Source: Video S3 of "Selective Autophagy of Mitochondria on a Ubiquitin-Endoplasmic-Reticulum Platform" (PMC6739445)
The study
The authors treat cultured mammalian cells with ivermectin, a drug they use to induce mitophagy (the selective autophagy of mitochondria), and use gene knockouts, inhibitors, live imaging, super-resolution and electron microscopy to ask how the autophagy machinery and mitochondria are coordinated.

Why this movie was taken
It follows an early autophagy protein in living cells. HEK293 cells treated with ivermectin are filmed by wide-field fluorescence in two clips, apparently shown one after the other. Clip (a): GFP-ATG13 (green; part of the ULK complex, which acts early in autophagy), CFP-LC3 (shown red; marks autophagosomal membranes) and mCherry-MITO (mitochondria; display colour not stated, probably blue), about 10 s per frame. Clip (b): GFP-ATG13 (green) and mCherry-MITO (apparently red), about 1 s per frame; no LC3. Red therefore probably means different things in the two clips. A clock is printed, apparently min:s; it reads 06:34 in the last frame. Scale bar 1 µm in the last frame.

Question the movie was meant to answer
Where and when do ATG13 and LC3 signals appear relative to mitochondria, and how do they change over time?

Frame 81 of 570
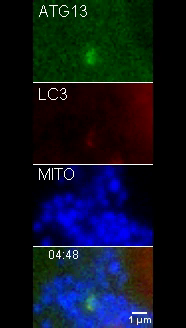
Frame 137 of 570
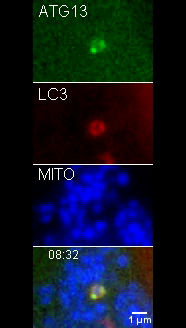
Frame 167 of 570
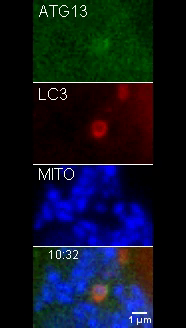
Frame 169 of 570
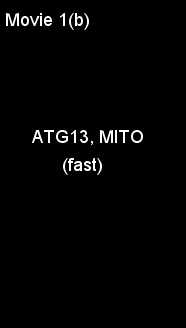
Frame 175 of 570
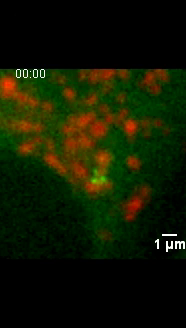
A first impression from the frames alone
Strong late ATG13 burst on a nearly complete LC3 ring. Seen: ATG13 fades to a trace by about 07:28 while LC3 forms a ring, then returns by 08:08-08:32 as two or three patches brighter than before, and falls again within about a minute. LC3 changes little during the burst. Established: in the usual sequence the ULK complex acts early, so its strongest recruitment would be expected before LC3 has outlined the cargo. Inference: ULK may have a late role, such as filling the last uncovered sector, supplying membrane or preparing closure, or the membrane may have reopened. The stable LC3 makes a pure focus artefact unlikely.

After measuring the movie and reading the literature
Late ATG13 wave on a nearly complete LC3 ring
In the one ring filmed with both markers, an early autophagy protein returns for a strong pulse of about 40 seconds when the membrane ring around a mitochondrial fragment is almost complete, and the ring's own marker rises by about 40% over the same minute; whether the first causes the second is untested.

One mitochondrial fragment is filmed while an LC3 ring forms around it. The first reader saw ATG13 fade, return strongly to the nearly complete ring, and fade again while LC3 hardly changed. What cannot be tested here comes first: no closure reporter, z-section or ring-stage perturbation exists in these files, and only one ring has both ATG13 and LC3.

The burst is real. Images are 8 s apart and each is shown twice, so it spans about five time points. Ring ATG13 was 36±4 before, 95 at peak, 35 after; the previous wave reached 71. Over the whole clip it is only marginally the brightest (178 versus 171). Two or three patches sit on the rim.

The LC3 part is wrong. LC3 rose about 40%, leaving its earlier trend in the ATG13 peak frame, then levelled off. The rise is the same at all apertures and in the half-disc away from a neighbouring LC3 object. Bleed-through is excluded because LC3 stays up. Some optical contribution is possible: fragment contrast rose about 20% and sharpness a few percent afterwards.

Did the burst fill the last gap? The ring was C-shaped until 08:00 and more even later, but the outline already looked closed at 08:08, when ATG13 had only begun to rise. The patches lie on LC3-positive rim. So the burst accompanies the end of coating; it is not shown to fill a gap, still less to seal a membrane.

The ordinary explanation is best, at about 60%. The source paper reports ATG13 waves of 30-60 s and prints this burst in Fig 4C at 8'32'' without remark. The companion study proposes that each wave adds LC3 membrane until the fragment is covered. A late wave with an LC3 increment, then no comparable wave in the remaining ~90 s, fits that. Refocus or rotation, and recruitment through existing LC3, remain live rivals.

In Video S4A the largest ATG13 wave (53 versus at most 32 earlier) also comes on a completed ring and is the last clear one, but that ring is optineurin, not LC3. The other three movies opened cannot test it.

What is left as new is small: a paired trace of one late wave and one LC3 rise, with LC3 less smooth than the paper describes. Paired ATG13-LC3 traces from many events, in optical sections, would decide whether a large terminal wave is a rule.

Verdict: a real, already pictured event of a known kind, with the LC3 statement corrected.

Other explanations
1. Axial rotation or refocus as a main contributor to amplitude (about 20%). For: wide-field and a moving fragment; ATG13 and LC3 rise together; fragment contrast and, later, sharpness rise too; ATG13 also jumps in a single frame at 06:24. Against: ATG13 returns to baseline while LC3 stays up; the LC3 ratio is 1.43 at every aperture from 5 to 11 px, whereas plain defocus should weaken with aperture; sharpness did not change during the burst itself.
2. Late ULK-complex recruitment by lipidated LC3/GABARAP already in the coat (about 15%). For: overlap with LC3-positive rim; in yeast Atg8-PE recruits and activates Atg1, whose activity disassembles the complex. Against: ATG13 leaves while LC3 stays high; projection blur can give the overlap.
3. Separate ATG13 site passing over the ring (about 4%). For: another LC3 object passes below at 07:44-08:56. Against: patches on opposite sides of the rim move with it over three frames, and that object has no matching ATG13.
4. Reopened membrane (about 1%): no gap opens during the burst; the later dips in ring uniformity come without comparable ATG13.

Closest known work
Nearest, opened: PMC8143212 (Dalle Pezze et al. 2020, same group). Same: repeated ATG13 translocations in ivermectin mitophagy, each hypothesised to add an LC3 patch until the fragment is covered; waves become rarer; number scales with diameter; new ATG13/LC3 domains imaged on a large fragment. Differs: LC3 time courses are model output, not measured with ATG13 per event; landing is assumed on LC3-free surface; a strong wave on a near-complete ring is not singled out in the passages read. Left as new: only the paired trace of one late wave with its LC3 rise.
PMC6739445 (source, opened): shows the burst, does not discuss it.
PMC8693860 (yeast Atg1, passages read): Atg8-PE recruits and activates Atg1, Atg1 activity disassembles the complex; no mammalian mitophagosome.
PMC6054611 (CHMP2A closure assay) and PMC6113293 (ULK1 in autophagosome-lysosome fusion): abstract openings only, not opened.

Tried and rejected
Bleed-through of GFP into CFP: rejected, LC3 does not fall with ATG13 and an instantaneous bleed term hardly helps (rms 0.91 to 0.88). Pure refocus: not the whole cause, but not fully excluded. Neighbouring LC3 object: excluded as the source of the step by the half-disc measurement. Passing site and reopening: see rivals. My first reading that the burst itself closes the gap: withdrawn, because the outline is already closed at burst onset. Assigning patches to the gap: failed, the ring turns between frames. Lag test: weak (0.35 at -8 s, 0.34 at 0); circular-shift p of 0 rests on 37 shifts of one autocorrelated trace and is not used. In a check the column labelled 'cov' was the wrong column and is not used. The first S4A tracking wandered and was replaced by a check.

